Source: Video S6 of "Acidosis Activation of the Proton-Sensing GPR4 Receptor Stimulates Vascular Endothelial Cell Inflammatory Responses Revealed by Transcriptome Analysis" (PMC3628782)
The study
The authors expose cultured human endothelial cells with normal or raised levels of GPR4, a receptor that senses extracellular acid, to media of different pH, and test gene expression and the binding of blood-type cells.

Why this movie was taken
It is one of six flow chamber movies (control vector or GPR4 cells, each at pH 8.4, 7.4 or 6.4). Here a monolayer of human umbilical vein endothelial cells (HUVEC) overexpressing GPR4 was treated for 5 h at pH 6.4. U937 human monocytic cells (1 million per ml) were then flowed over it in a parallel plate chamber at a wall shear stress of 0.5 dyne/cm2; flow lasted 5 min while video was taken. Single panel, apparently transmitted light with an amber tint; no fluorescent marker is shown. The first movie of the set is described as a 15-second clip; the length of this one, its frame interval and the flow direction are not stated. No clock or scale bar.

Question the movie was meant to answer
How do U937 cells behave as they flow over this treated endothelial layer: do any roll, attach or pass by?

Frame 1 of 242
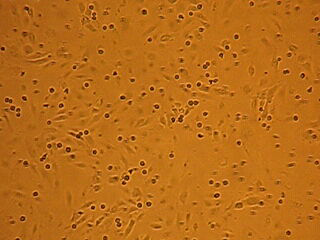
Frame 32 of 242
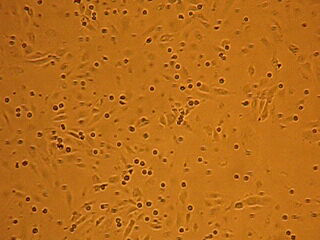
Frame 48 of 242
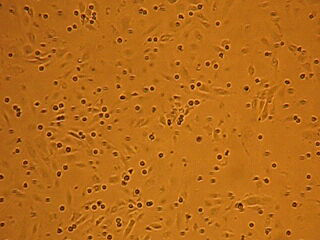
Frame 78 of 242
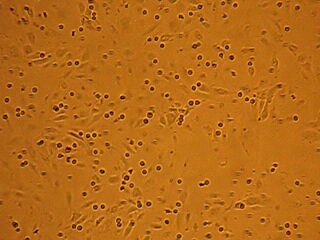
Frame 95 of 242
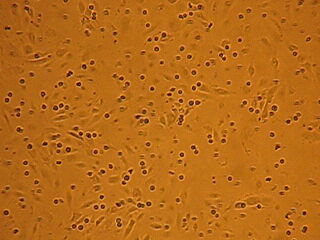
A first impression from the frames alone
U937 retention is confined to adhesive patches, and the smooth region acts as a built-in non-adhesive control. Seen: the left and central parts of the layer hold many U937 cells and gain more. The smooth region right of centre keeps none, although many near-surface cells cross it and one paused there only at about frames 107-112. Inference: this region may lack HUVEC, or its HUVEC may display less E-selectin or VCAM-1 or carry less GPR4. If it is bare substrate, its failure to hold cells argues against simple settling or nonspecific sticking to the chamber. If it is confluent, endothelial responses to acid differ sharply between neighbouring regions. In either case, counts per field depend on which field was filmed.

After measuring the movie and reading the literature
Monocytes stick mostly on visible vessel-lining cells
In one clip of an acid-treated layer, 22 of 28 newly stopped monocyte-like cells stuck in the half of the field with the most visible blood-vessel cells, and none of 71 stuck in a smooth patch that many cells crossed, probably because few or no blood-vessel cells are there.

What could not be tested comes first: no stain shows whether HUVEC cover the smooth area, and there is no second GPR4 pH 6.4 movie. The only other movie with several arrests, vector pH 6.4, has 6 and shows no preference for textured layer. The claim is therefore about one field.

In that field the first reader saw correctly. Of 71 sites where a U937 cell stayed put, 34 present at the start and 37 later, none lies in the smooth patch right of centre, 13.6% of the view. Zero survives modest changes of outline. The patch is not starved: it received 11% of slow near-wall path, 87 tracks were followed in it, and speeds were similar to those outside, if slightly faster. The pause at frames 107-112 is there and the cell leaves.

The outline was drawn after seeing the result, so I tested without it. I measured texture of the layer early in the clip, masked attached U937, and normalised to near-wall path. New arrests rose from 2 where 7.1 were expected in the smoothest quarter to 13 where 6.4 were expected in the most textured. A second detector agreed, as did the 15 arrests far from any earlier U937. But 6 of 28 arrests were in the smoother half, so 'confined' is too strong. Given texture, the patch should catch only 1.4 cells and its zero is unremarkable (P=0.23): it is the low end of a gradient.

The averaged image shows almost no cell bodies in the patch. Bare or thinly covered substrate is the simplest reading, and this laboratory later reported 10-11% gap area in HUVEC/GPR4 after 5 h at pH 6.4. Read so, the patch argues against settling or sticking to the chamber, as the reader proposed. GPR4 layers at pH 8.4 and 7.4, textured but not acid-treated, gained no cells, which argues against plain roughness. Flat, intact but less adhesive HUVEC are not excluded; earlier work found adhesion did not follow GPR4-GFP.

New arrests also lie nearer to each other and to earlier U937 than texture predicts (P 0.03-0.04): U937-on-U937 capture or unusually adhesive HUVEC, undecided.

The paper plots cells per whole-field area; its Fig 7A shows clusters beside smooth areas without comment. Uneven adhesion is known for these cells and for ICAM-1 mosaics under flow. What remains is practical: in this field, counts per area mix adhesiveness with HUVEC cover.

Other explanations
1. Flat, confluent but less adhesive HUVEC in the patch (about 20%). For: adhesiveness differs between HUVEC/GPR4 cells at pH 6.4 and does not follow GPR4-GFP (PMC3217975); textured upper right (x>240, y<120) held 0 new cells where 2.6 are expected (weak). Against: almost no cell bodies seen in the patch. Untested: staining.
2. Fewer or higher-travelling cells there (about 5%). Against: 11-13% of path for 13.6% of area. For: slightly faster cells (6.5 vs 6.1 px/frame). True height not measured.
3. Mechanical trapping by rough cells as sole cause (about 5%). Against: textured GPR4 pH 8.4/7.4 layers, 0 new arrests. Acid-retracted cells could be rougher, so a contribution is open.
4. Capture seeded by U937 already attached (possible contribution, overlapping with the others). For: 36% of new arrests within 12 px of an initial U937 vs 18% expected after texture (P=0.03); nearest neighbour 15.9 vs 23.4 px (P=0.04). Against as whole cause: 15 arrests at least 15 px away still favour texture. Unusually adhesive HUVEC would look the same.
5. Chance or a polygon chosen afterwards: for the patch alone it cannot be dismissed once texture is allowed for (P=0.23); for the texture gradient it is unlikely (0 of 4,000).

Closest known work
Nearest: PMC3217975 (opened), same laboratory, same cells, pH 6.4, U937, static assay. Its text says HUVEC/GPR4 adhesiveness differs between cells and does not track GPR4-GFP (Fig S3; text and legend read, picture not seen). Same: patchy U937 adhesion. Different: no flow, flux normalisation or uncovered area. It argues against the reader's 'less GPR4' option.
PMC6997876 (opened): HUVEC/GPR4 at pH 6.4 for 5 h open gaps, 10-11% of area vs about 4% vector. Supports gaps; no U937 in the passages read, and paracellular gaps may be smaller than this patch.
PMC9827561 (opened): TNF-treated endothelium under flow; uneven ICAM-1 sets transmigration hotspots; 90% of neutrophils adhered to ICAM-1-GFP cells in mosaics. Same principle, other leukocyte and stimulus.
PMC3628782 (opened): source.
Left as new: only the flux-normalised map of U937 arrest on an acid-treated GPR4 layer in one field. Seven searches found no such map.

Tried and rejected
Nucleus-like blob counts and distance to the nearest blob: too few blobs in low-contrast movies (10 in vector pH 8.4), largest empty circle set by field edges, so not used for cover. By that measure attached cells in main were only slightly nearer to blobs than the field (13.3 vs 15.8 px), a weak result. Strict arrest thresholds missed dim attached cells in vector pH 6.4; a change-based detector replaced them. Minimum projection was filled by moving cells. Share of steps below 3 px/frame barely separated polygon from outside (2.7 vs 3.7%). Regional differences beyond texture: x>240 outside polygon 2 observed vs 3.3 expected, P=0.33, not significant. No scale or frame rate is given, so no physical speeds are claimed.

